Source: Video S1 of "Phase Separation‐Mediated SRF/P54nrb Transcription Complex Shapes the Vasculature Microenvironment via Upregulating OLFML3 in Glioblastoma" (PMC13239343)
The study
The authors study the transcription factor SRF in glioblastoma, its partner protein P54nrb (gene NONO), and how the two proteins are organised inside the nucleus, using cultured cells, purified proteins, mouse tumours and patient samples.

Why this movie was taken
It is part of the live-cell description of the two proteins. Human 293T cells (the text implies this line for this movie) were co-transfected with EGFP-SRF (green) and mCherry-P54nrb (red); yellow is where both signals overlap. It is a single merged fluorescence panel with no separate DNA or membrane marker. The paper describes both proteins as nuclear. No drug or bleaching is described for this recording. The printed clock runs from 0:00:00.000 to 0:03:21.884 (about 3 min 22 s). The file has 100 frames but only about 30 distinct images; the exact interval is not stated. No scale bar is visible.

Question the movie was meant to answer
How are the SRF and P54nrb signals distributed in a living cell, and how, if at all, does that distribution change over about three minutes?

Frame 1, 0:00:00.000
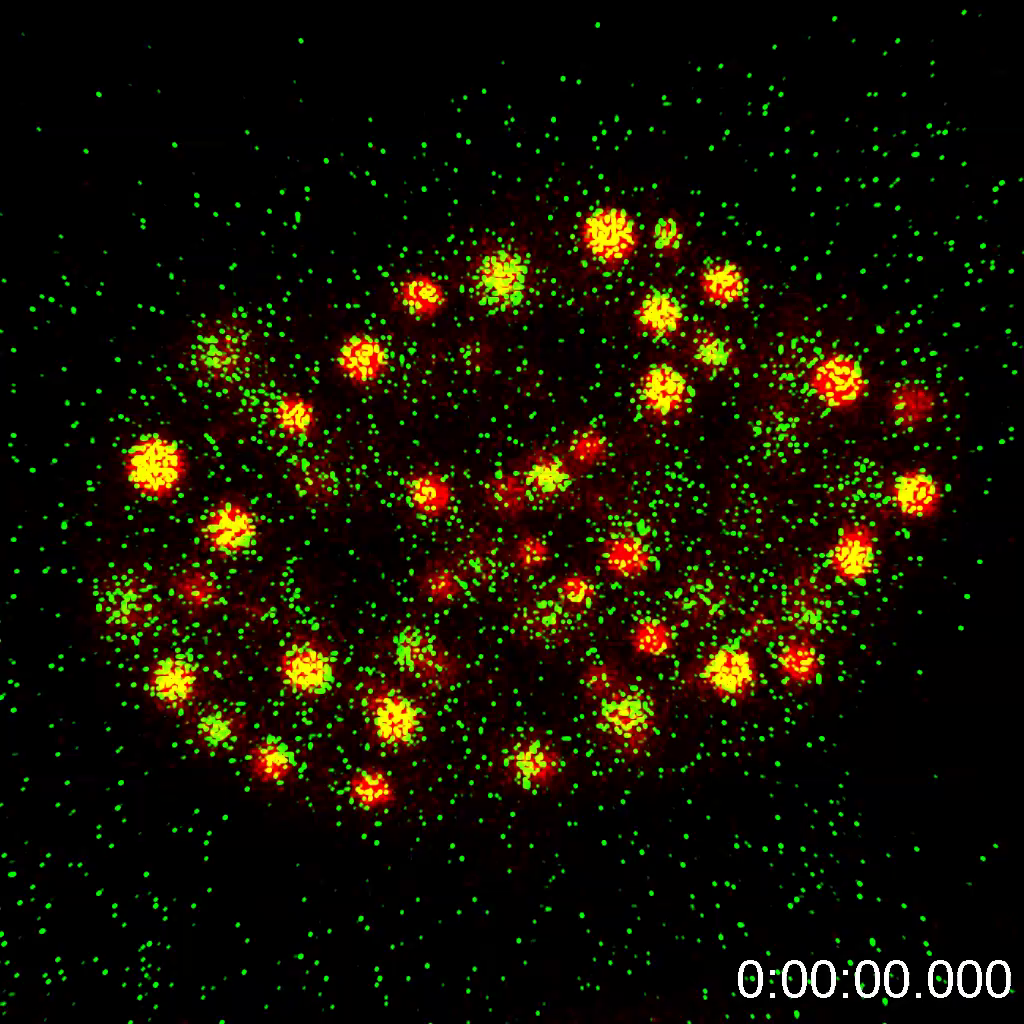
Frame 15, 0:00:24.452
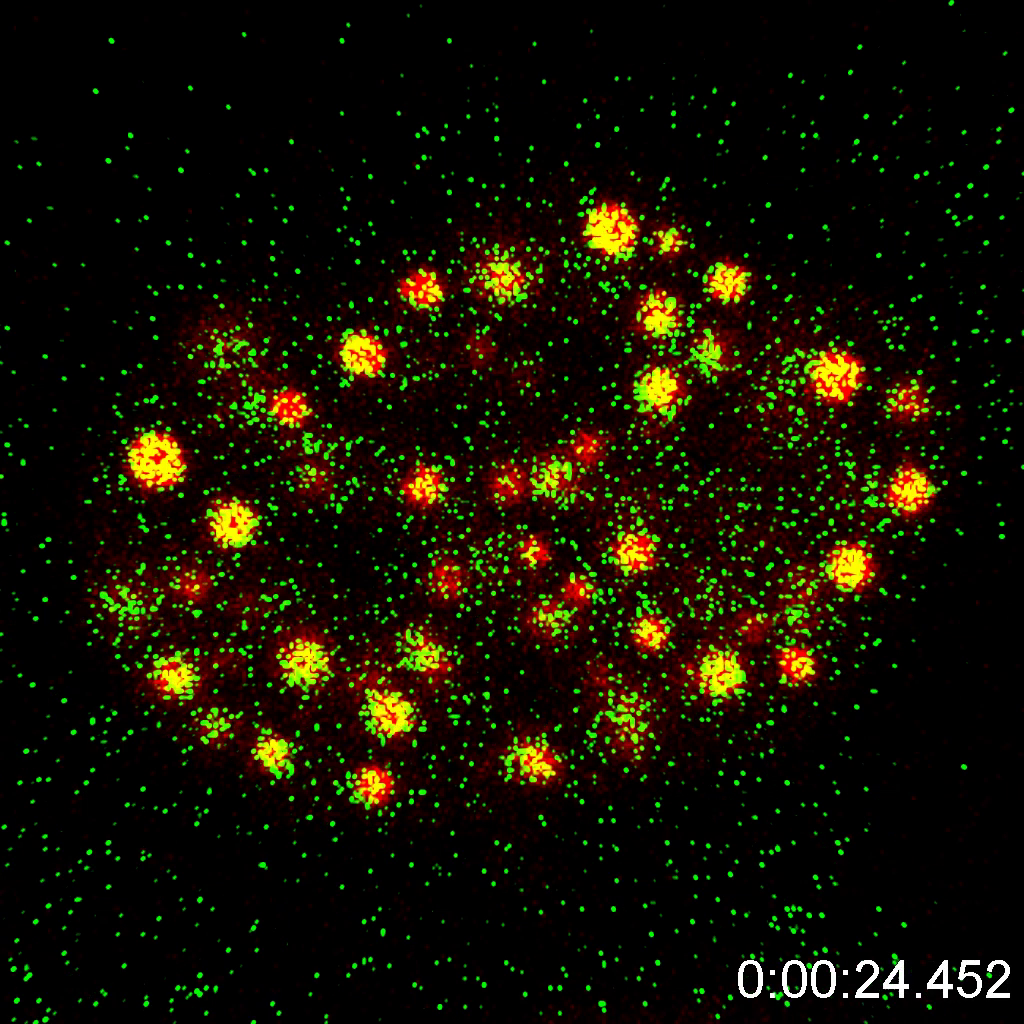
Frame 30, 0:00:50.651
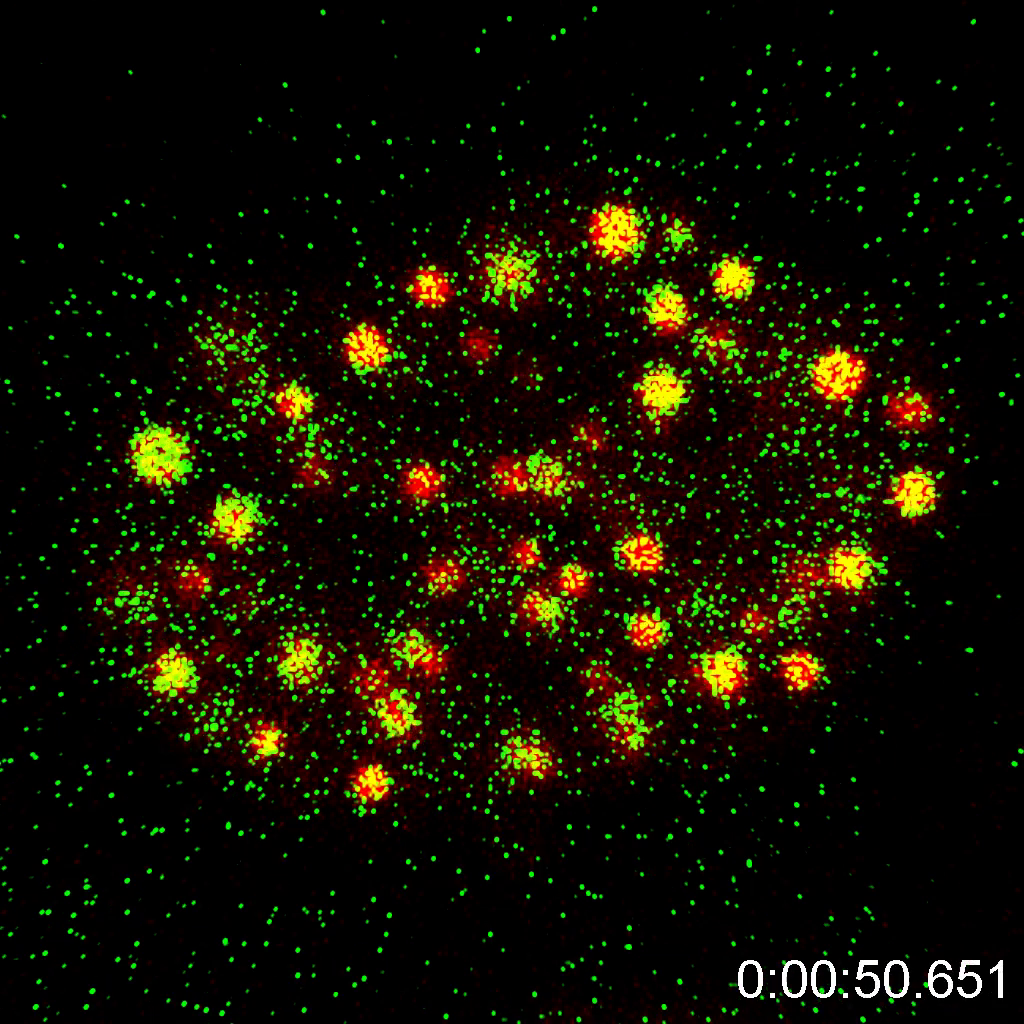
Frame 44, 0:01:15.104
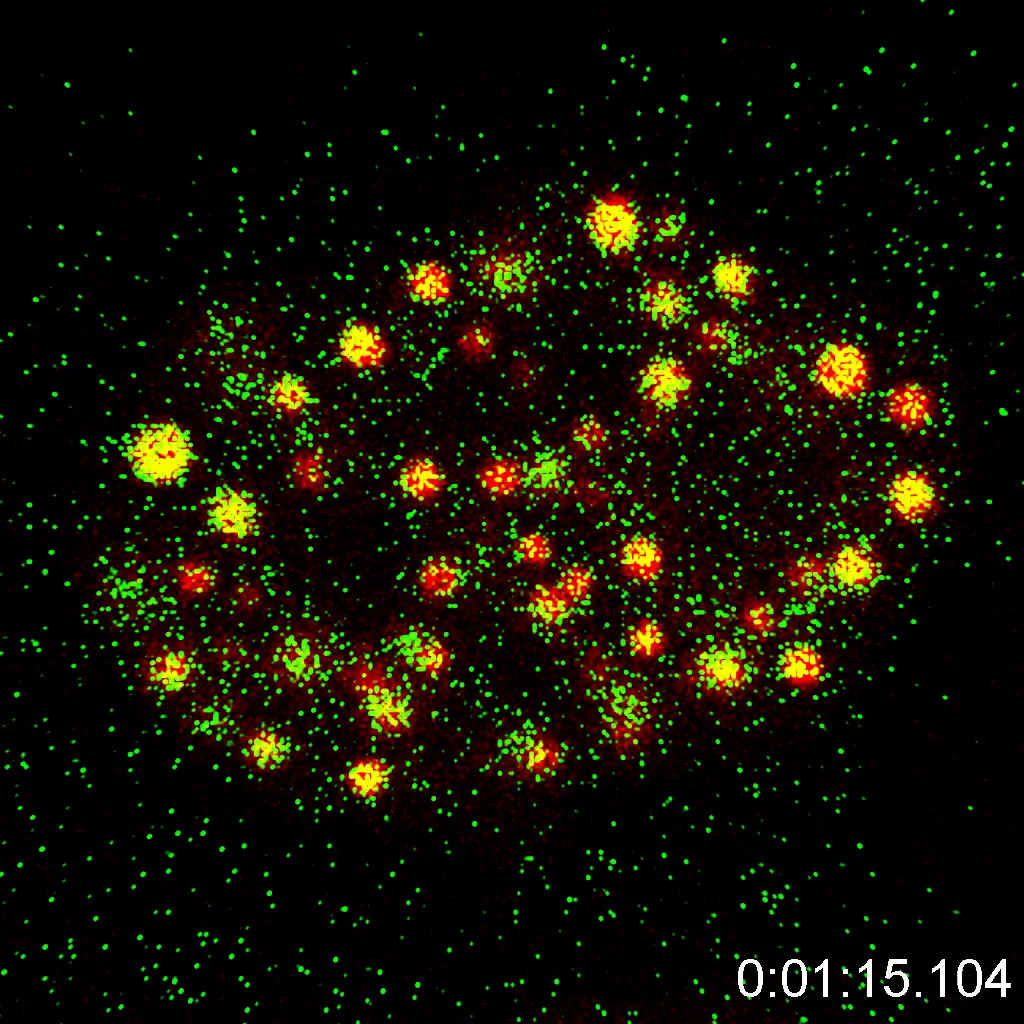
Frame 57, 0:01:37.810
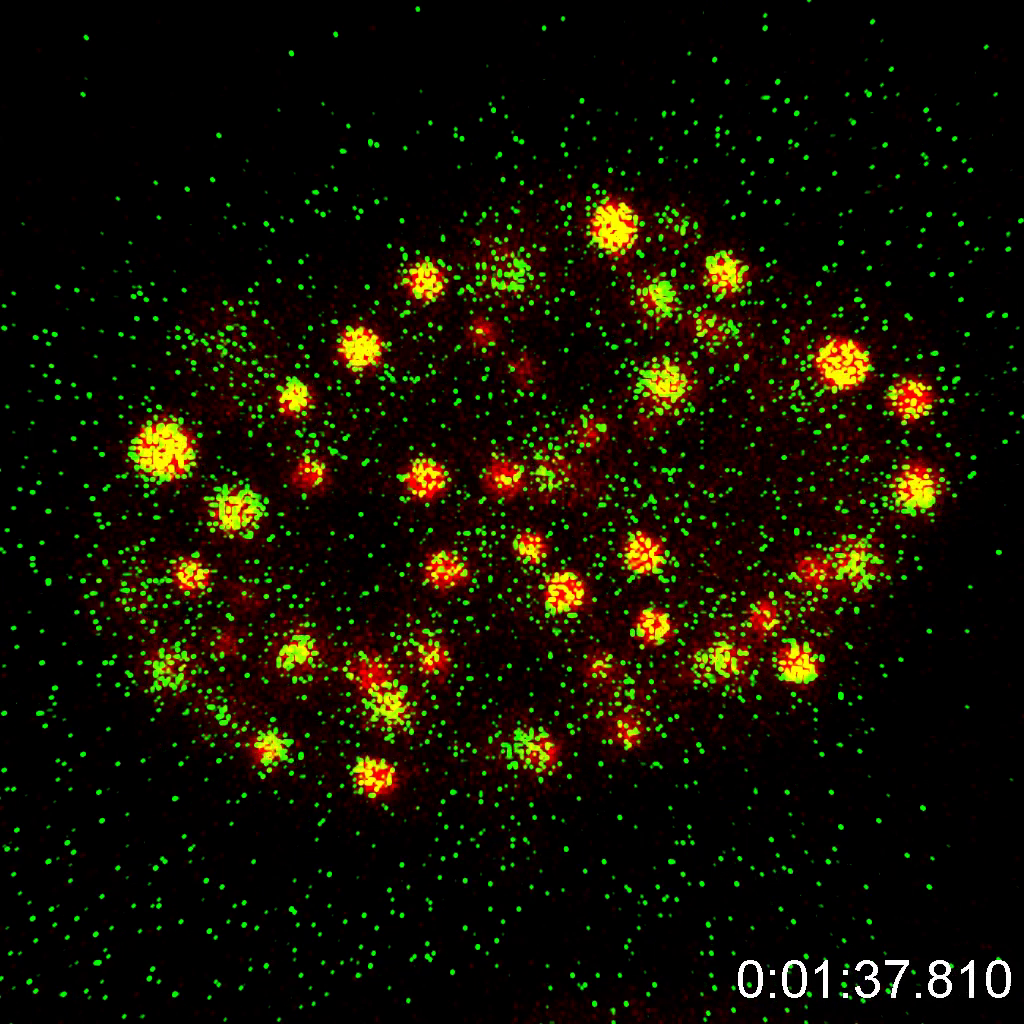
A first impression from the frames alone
P54nrb empties and refills in one body while SRF and the body's outline persist. P54nrb drops abruptly by frame 20 (clock 33 s) while SRF stays. P54nrb then returns over tens of seconds, core and rim together. The background mentions no bleaching, yet this is almost certainly a photobleaching test. The body does not shrink or change shape while most of its fluorescent P54nrb is replaced, so P54nrb exchanges within a stable body. The synchronous core and rim suggest fast internal mixing with a slower exchange step at the surface or in the nucleoplasm, though sampling of about 6 s could hide an inward front.

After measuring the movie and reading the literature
A planned bleaching test, already published
One nuclear droplet loses its red P54nrb signal and regains it within about a minute while green SRF stays, because the authors bleached it on purpose, and they publish what is evidently the same droplet in Figure 5C and a companion video.

What cannot be tested comes first. This is one bleached body in one nucleus, with no fixed-cell control found, no half-body bleach and a clipped display.

The observation is real. Of 52 tracked bodies, one loses its P54nrb signal, to about 15% of its earlier level at the image shown from frame 20 (33 s); none of the other 51 drops as far. It returns with an apparent half-time near 14 s and reaches its earlier level by about 85 s. SRF never falls.

The first reader guessed a bleaching test, and the source paper confirms it. The text reports FRAP of P54nrb and SRF puncta, Figure 5C plots the P54nrb case, and a companion video is a close-up of this very body in this recording: template match 0.98, curve correlation 0.99. That is no independent repeat: there are 0 of 5 for P54nrb. One other movie bleaches SRF instead.

The reader then argued that core and rim refill together. In the early images they do: rim minus core lies between -0.11 and +0.02. A simulated inward front with the same half-time, blurred and sampled alike, would give about +0.12 to +0.44 over the next five images; a well-mixed body would not. So recovery limited by slow diffusion inside the body is disfavoured. That is as far as the data go. A slow surface, supply from the nucleoplasm, binding throughout the body and mCherry switching in place remain. Whole-body bleaching also cannot tell a liquid droplet from clustered binding sites.

Some measurements go against a neat story. The fitted core, middle and rim rates differ beyond formal error. The companion video gives 0.5% left rather than 15%, so depth depends on display scaling. In the SRF video the core recovers more slowly than the outside, so 'core and rim together' must not be extended to SRF. The body's SRF rises 23% and later 34%; no other of 25 bright bodies does this, but 5 and 14 of all 51 do, and red ends higher too, which suits growth or focus.

Two cautions for readers of the paper, both inferred: the plotted axis runs 15 s although the movie clock shows recovery over about 40 s, and the recording apparently used for fusion and growth contains a bleach that the passages read do not mention there.

Verdict: real, deliberate and already plotted by the authors. What is left is a single-body hint that exchange is not limited inside the body. Best next test: unsaturated half-body bleaching with a fixed-cell control.

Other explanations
1. Reversible darkening of mCherry: about 8%. For: fluorescent proteins can switch and mislead FRAP; equal core and rim is also what switching in place would give. Against: it would need nearly all molecules to switch back over tens of seconds. Loss of red outside the body (2095 to 2049 after the bleach) cannot decide it, since that signal was already falling.
2. Focus change: under 1%. SRF and outline stay.
3. Spontaneous release and refill: under 1%. The figure labels the matching image 'bleach'.
4. Splice or coding artefact: under 1%. Same event in the separately rendered companion video.
5. Recovery limited by diffusion within the body: disfavoured, not excluded given assumed optics and clipping.
Side finding, SRF rise: growth or refocusing about 60%, noise or clipping about 25%, loss of EGFP-to-mCherry energy transfer about 10% (it should reverse as red returns; it does not), SRF-specific recruitment about 5%.

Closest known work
Nearest: PMC13239343 (source, opened: passages and Figure 5). Same body, same bleach, same conclusion of recovery. Left over: core-rim comparison and SRF persistence, both n = 1.
PMC11424094 (opened, passages): uniform recovery expected when internal mixing is fast relative to exchange; same reasoning, model and LAF-1 data.
PMC13645380 (opened, passages): five rate limits, including attachment through the body; DNA nanostars.
PMC9758202 (opened, passages): whole-body FRAP cannot distinguish phase separation from clustered binding; half-bleaching can.
PMC4169462 (opened, passages): photoswitching artefacts in FRAP.
PMC8693076 (opened; no text match for FRAP or photobleach): NONO promotes TAZ condensates.
PMC10457456 (opened, passages): FRAP of ALKBH5 droplets in vitro.
PMC12848012, PMC11053584: search abstracts only, not opened.

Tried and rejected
Inward P54nrb front: not seen, and the same measure finds a simulated front under three blurs. 
Core lag in SRF recovery (s001): core half-time 9.7 s against shell 6.5 and outer 6.2 s; the rates differ beyond formal fit error, and core trails outer in raw fractions (0.42, 0.45, 0.50 at frame 11). My first draft wrongly called this within error. But the background is not subtracted and the outer zone starts higher (0.38 against 0.30), so I claim no SRF front; it does count against extending 'core and rim together' to SRF. 
Energy transfer: green steps up at the bleach but keeps rising as red returns; 15 of 51 bodies step as much. 
SRF rise as a special property: not unique among all bodies, though none of the ten brightest in green matches it (0.91-1.08 early, 0.66-1.19 later). 
Nuclear depletion as proof of exchange: masked by a steady fall.

